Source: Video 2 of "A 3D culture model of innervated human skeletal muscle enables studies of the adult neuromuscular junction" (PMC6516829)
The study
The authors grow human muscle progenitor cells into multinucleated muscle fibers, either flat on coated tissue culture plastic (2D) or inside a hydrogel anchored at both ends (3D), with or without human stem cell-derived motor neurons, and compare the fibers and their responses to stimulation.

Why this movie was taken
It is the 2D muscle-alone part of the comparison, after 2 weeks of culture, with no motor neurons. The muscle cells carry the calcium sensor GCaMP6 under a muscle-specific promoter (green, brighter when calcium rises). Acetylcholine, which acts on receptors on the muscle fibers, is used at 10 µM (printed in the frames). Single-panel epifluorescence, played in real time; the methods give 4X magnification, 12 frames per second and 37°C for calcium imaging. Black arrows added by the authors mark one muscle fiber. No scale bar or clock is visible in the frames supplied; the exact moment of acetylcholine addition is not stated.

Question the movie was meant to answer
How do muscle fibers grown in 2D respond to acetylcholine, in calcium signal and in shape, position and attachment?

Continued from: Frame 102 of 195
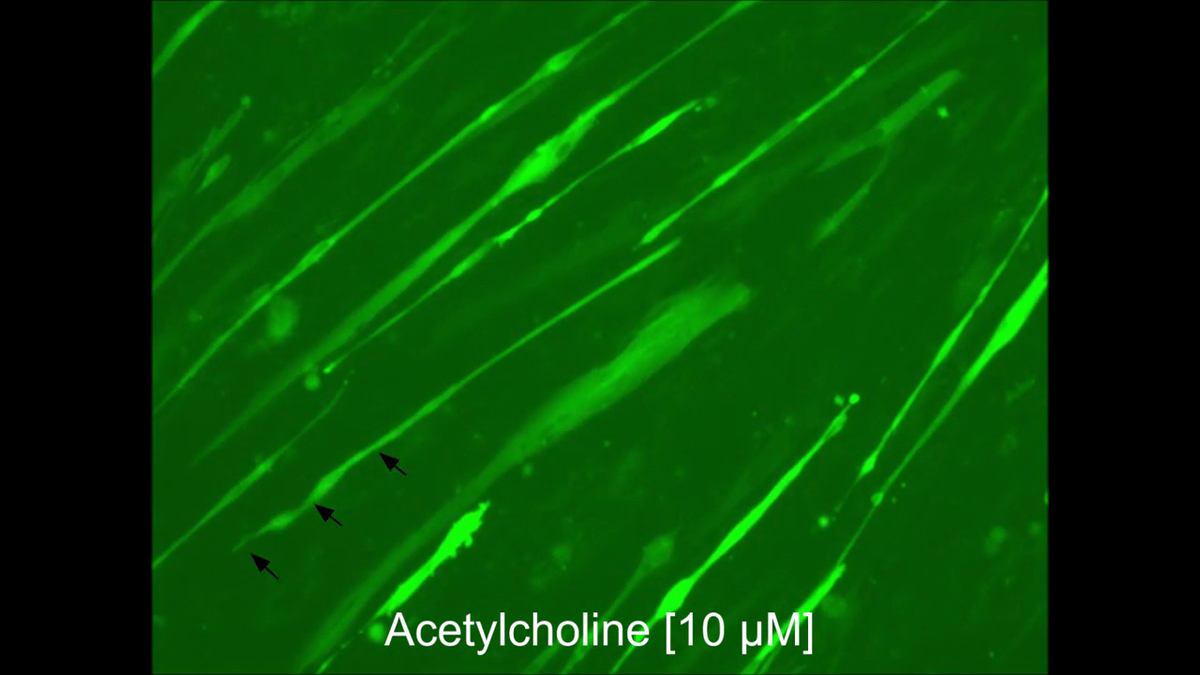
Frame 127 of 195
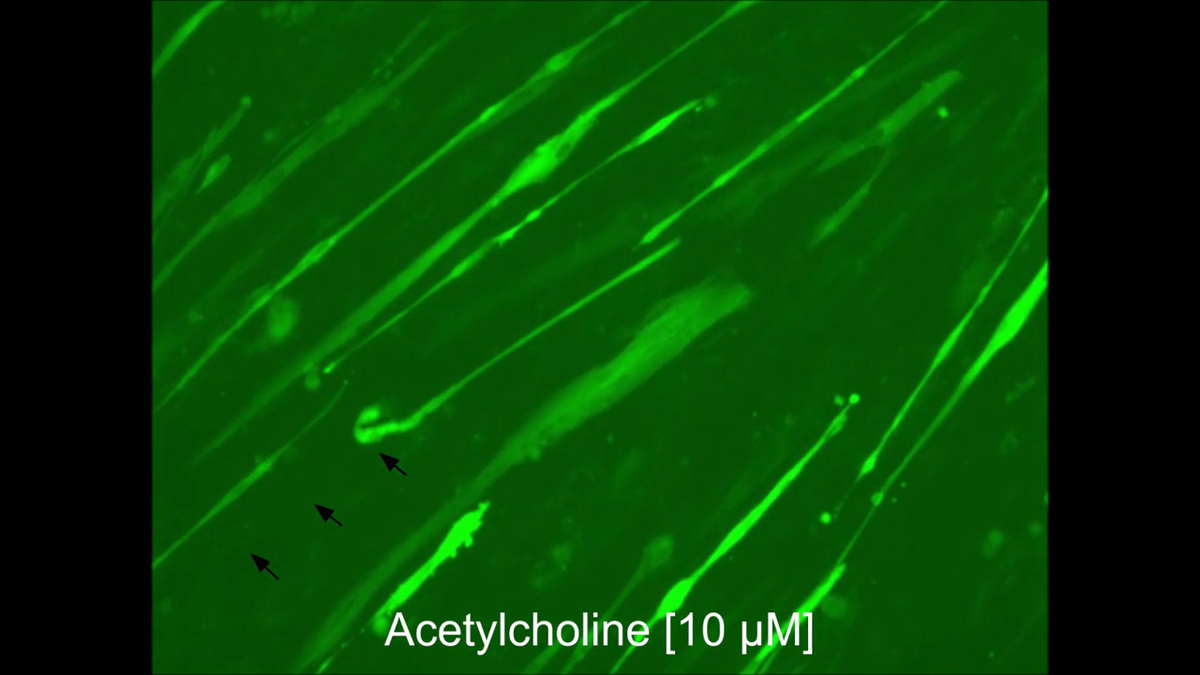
The arrowed fiber has torn its lower part free of the plastic and is curling up as it shortens, over about 1.4 seconds at 12 distinct images per second. The free segment first buckles sideways within about a quarter of a second, probably as a remaining contact gives way. It then folds back more slowly into a tight hook near the uppermost arrow. Its tip blurs on the way, so it has probably lifted off the surface.

Passive recoil may drive the first snap, but continued shortening and thickening favor active myosin contraction. Curling suggests one side shortens more or peels later than the other; fluid drag could help swing the tip but would not by itself shorten the fiber. Beyond the hook the fiber stays straight and its far end holds, so adhesions there probably still bear tension.

GCaMP6 remains bright in most neighbours, including one the tip swings close to, and none of them moves, so detachment is still confined to this fiber. The long thin fiber above the spindle-shaped one is dimming gradually, an early sign that calcium may be recovering at different rates.

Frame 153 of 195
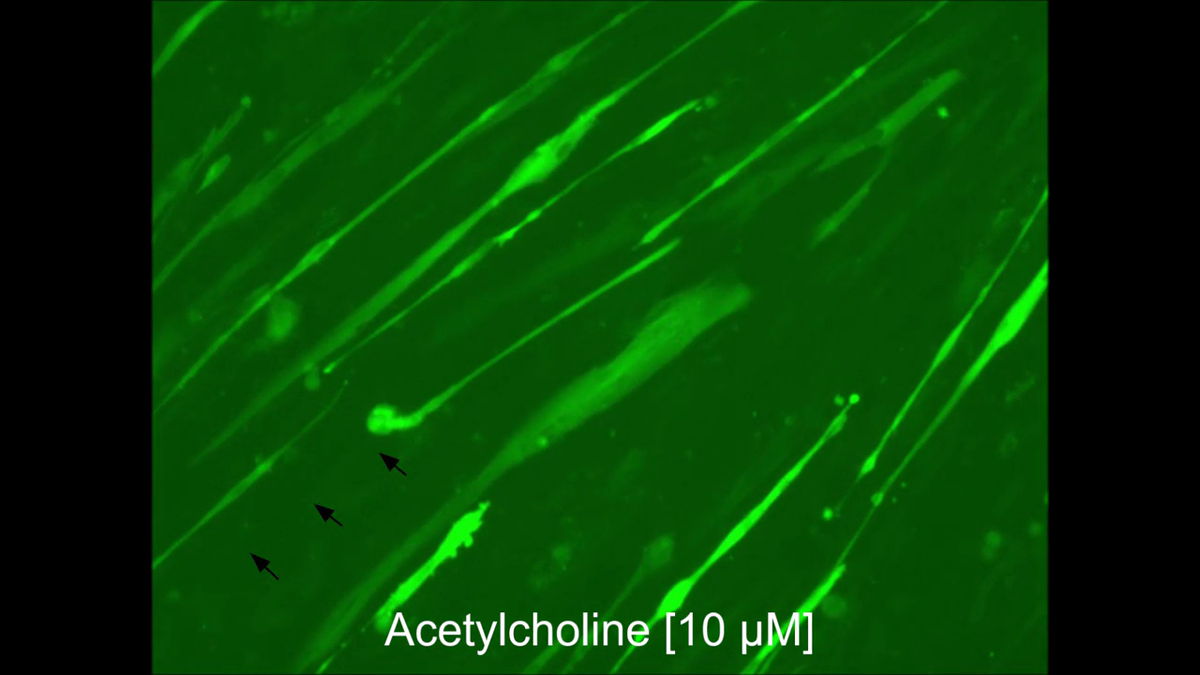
The freed part of the arrowed fiber is finishing its collapse, closing from an open hook into a compact knob over about 1.4 seconds at 12 distinct images per second. Its folded tip draws against the shaft mostly in the first half of this time, then the knob tightens and creeps slightly inward. Such slow compaction, well after the first snap, fits continued myosin shortening without a load better than elastic recoil alone. The slowing probably means the segment is nearing its shortest length or is jammed against itself. The knob's growing brightness may largely reflect folded cytoplasm.

The bend where the knob meets the straight shaft barely moves, and the far end holds, so peeling has probably stalled at a firmer contact near the bend.

About 7 seconds after the first response, calcium is no longer equally high everywhere. The central and branched fibers keep nearly all of their GCaMP6 rise, but the long thin fiber above the spindle-shaped one has lost about a third of its own. A general bleaching of the sensor would dim them alike, so reuptake or receptor desensitization is probably ahead there. All neighbours keep their positions.

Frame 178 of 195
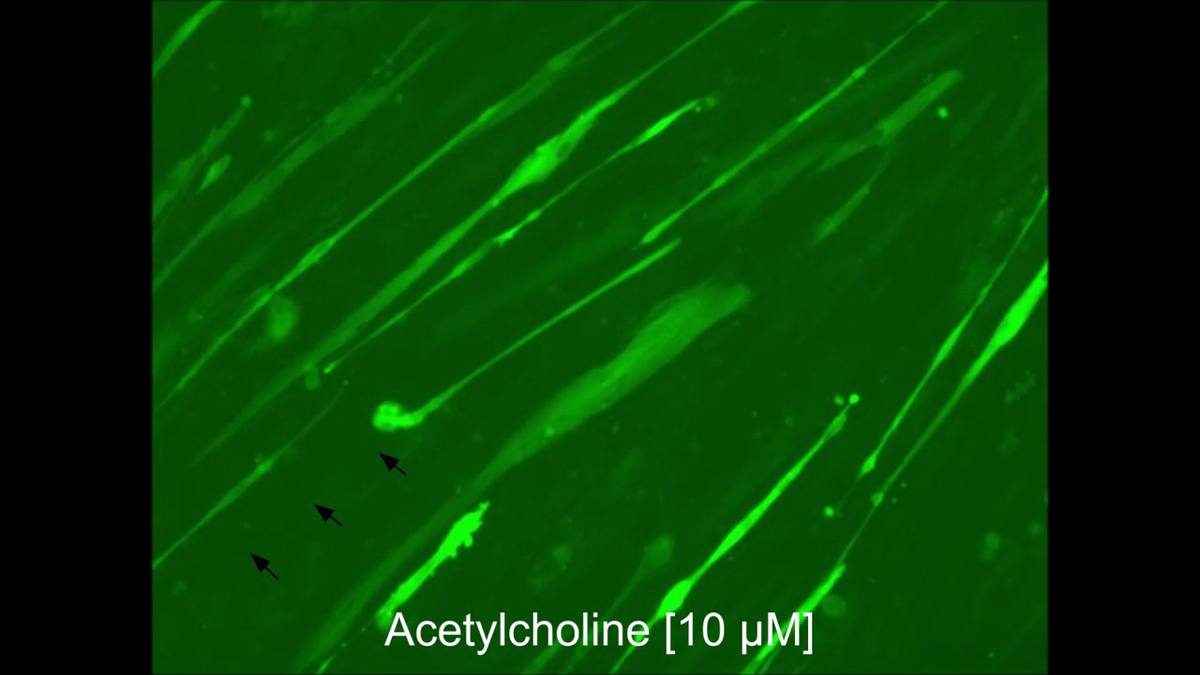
The freed part of the arrowed fiber has almost stopped contracting. Over about 1.4 seconds, at 12 distinct images per second, its knob only rounds up slightly and creeps a little further inward, far more slowly than during the earlier collapse. The folded segment is probably near its shortest length, with myosin working against its own packed cytoplasm. The straight shaft neither shortens visibly nor slackens, and its far end holds, so the remaining adhesions have halted the peeling and probably still carry tension.

The knob's GCaMP6 signal still rises slightly, most simply because more cytoplasm is packed into it, although calcium cannot be separated from that. The neighbours stay in place nearly 9 seconds after the first response, but their calcium is diverging. The long thin fiber above the spindle-shaped one has lost almost half of its rise and the long fiber above the arrowed fiber's far end about a quarter, while the branched fiber is steady. Recovery has therefore probably begun in some fibers although acetylcholine should still be present. Why this one fiber came loose stays open: it may have gripped less or pulled harder, because force was not measured.

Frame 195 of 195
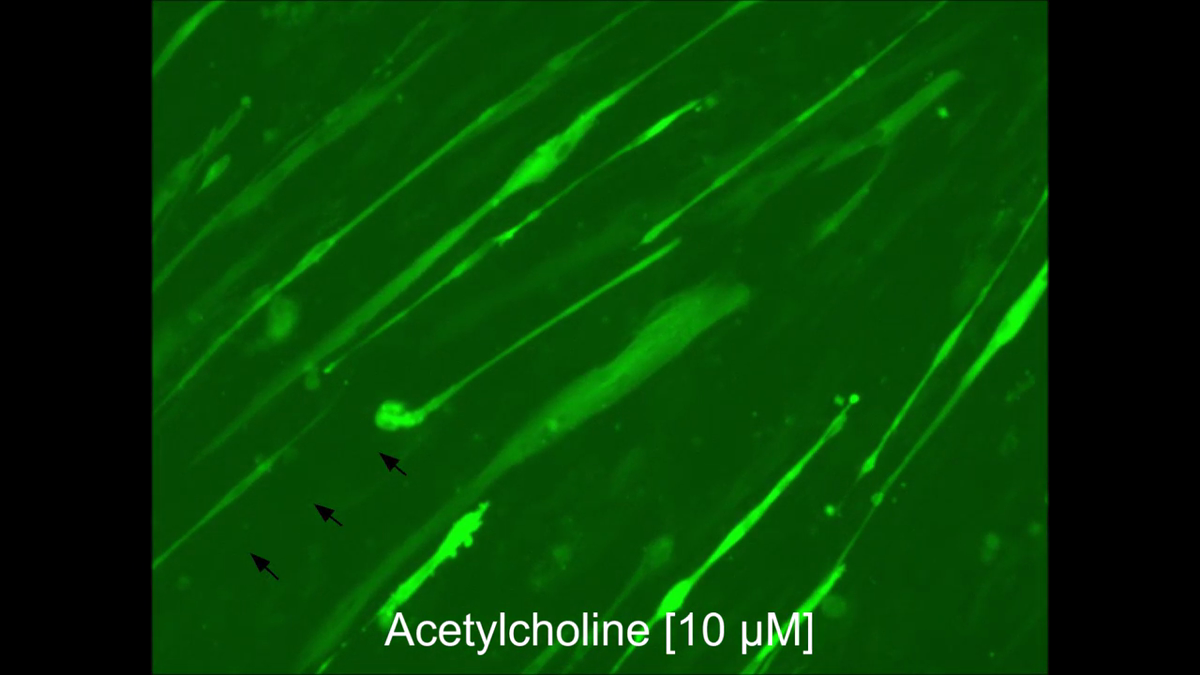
The arrowed fiber has settled into a nearly stable collapsed state. Over about 0.9 seconds, at 12 distinct images per second, its knob creeps inward only very slightly, while the shaft stays straight and its far end holds. The folded segment has probably reached its shortest length, and the remaining adhesions probably still carry tension, though a straight shaft alone does not prove it.

The neighbours keep their positions, and the recording ends between 9 and 10 seconds after the first response with calcium still raised but uneven. The central and arrowed fibers keep most of their GCaMP6 rise, and the branched fiber nearly all of it. The long thin fiber above the spindle-shaped one has lost about half, and a rounded cell beside the lower spindle fiber, which brightened with the fibers, is back near its starting level. Acetylcholine probably still outpaces desensitization and reuptake in most fibers but not in all, although nothing here blocks its receptors or tests fluid addition alone.

Many fibers thus raised calcium together, but only one visibly detached and collapsed, seconds after its calcium rose. On plastic, sustained activation can exceed a fiber's anchorage, and calcium signal alone does not predict which fiber fails.

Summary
Fused human muscle fibers lie on coated plastic, held by adhesions, with no nerves. In skeletal muscle generally, acetylcholine opens nicotinic receptors, depolarization releases stored calcium, and calcium lets myosin pull. Times assume 12 distinct images per second; every third movie frame is a repeat, so the 195 frames span about 11 seconds.

For about 1.1 seconds the fibers stayed quiet. By frame 22, after a probable cut in the recording, many raised calcium together; the broad central fiber and branched fiber followed within a few tenths of a second. In the arrowed fiber the middle rose first and the far end filled in more slowly. Calcium reached a plateau by about 3 seconds. Most fibers kept most of it to the end, probably because acetylcholine remained in the bath, but some lost up to half.

Force showed itself later. After a barely visible creep, the arrowed fiber lost its lower anchorage and slid inward in steps between about 4.5 and 5.7 seconds. By 7 seconds its free segment had buckled into a hook, and by 8.5 seconds it had packed into a knob, then nearly stopped. Its far end held throughout, and its neighbours stayed in place.

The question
Fibers in 2D respond to acetylcholine with a widespread calcium rise that lasts seconds (frames 22 to 58). Most keep their position and attachment, but one shortens, detaches at one end and curls up (frames 76 to 153), then stays collapsed (frame 195). Contraction on plastic can therefore exceed a fiber's anchorage. Human myotubes in another 2D culture also contract and detach, spontaneously [PMC12166125].

The movie answers partly. The calcium rise and the detachment are clear. Acetylcholine as the cause is likely but untested here, because the addition is not timed and neither a fluid-only control nor a receptor blocker is shown. In the paper's 3D co-culture movie, saline gave only a small rise and acetylcholine a large one, which supports it in a different preparation. One arrowed fiber cannot give the frequency of detachment, and force in the fibers that stayed still is unknown.

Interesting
1. Calcium rose unevenly within single fibers as well as between them (frames 22 to 48): the middle of the arrowed fiber and the upper part of the central fiber led, and their other parts lagged by tenths of a second to a second. Receptors may be clustered, or local depolarization may dominate over action potentials. The order is clear, its cause a guess. Test: fast uniform perfusion, voltage imaging, and bungarotoxin labelling of receptors on the same fibers.

2. The arrowed fiber failed at one end, and peeling stopped at a bend, leaving a straight shaft (frames 127 to 195). Adhesion strength may vary along a fiber. The arrest is clear; its cause is a guess. Test: image integrin or vinculin alongside traction force, then cut the shaft with a laser to see whether it recoils.

3. Calcium did not persist equally. By frame 195 the long thin fiber above the spindle-shaped one had lost about half of its rise above background, while the branched and central fibers kept nearly all or most of theirs. Common bleaching cannot explain the difference; faster reuptake, receptor desensitization or a local focus change could. Confidence is moderate. Test: ratiometric calcium imaging with longer recording and acetylcholine washout.

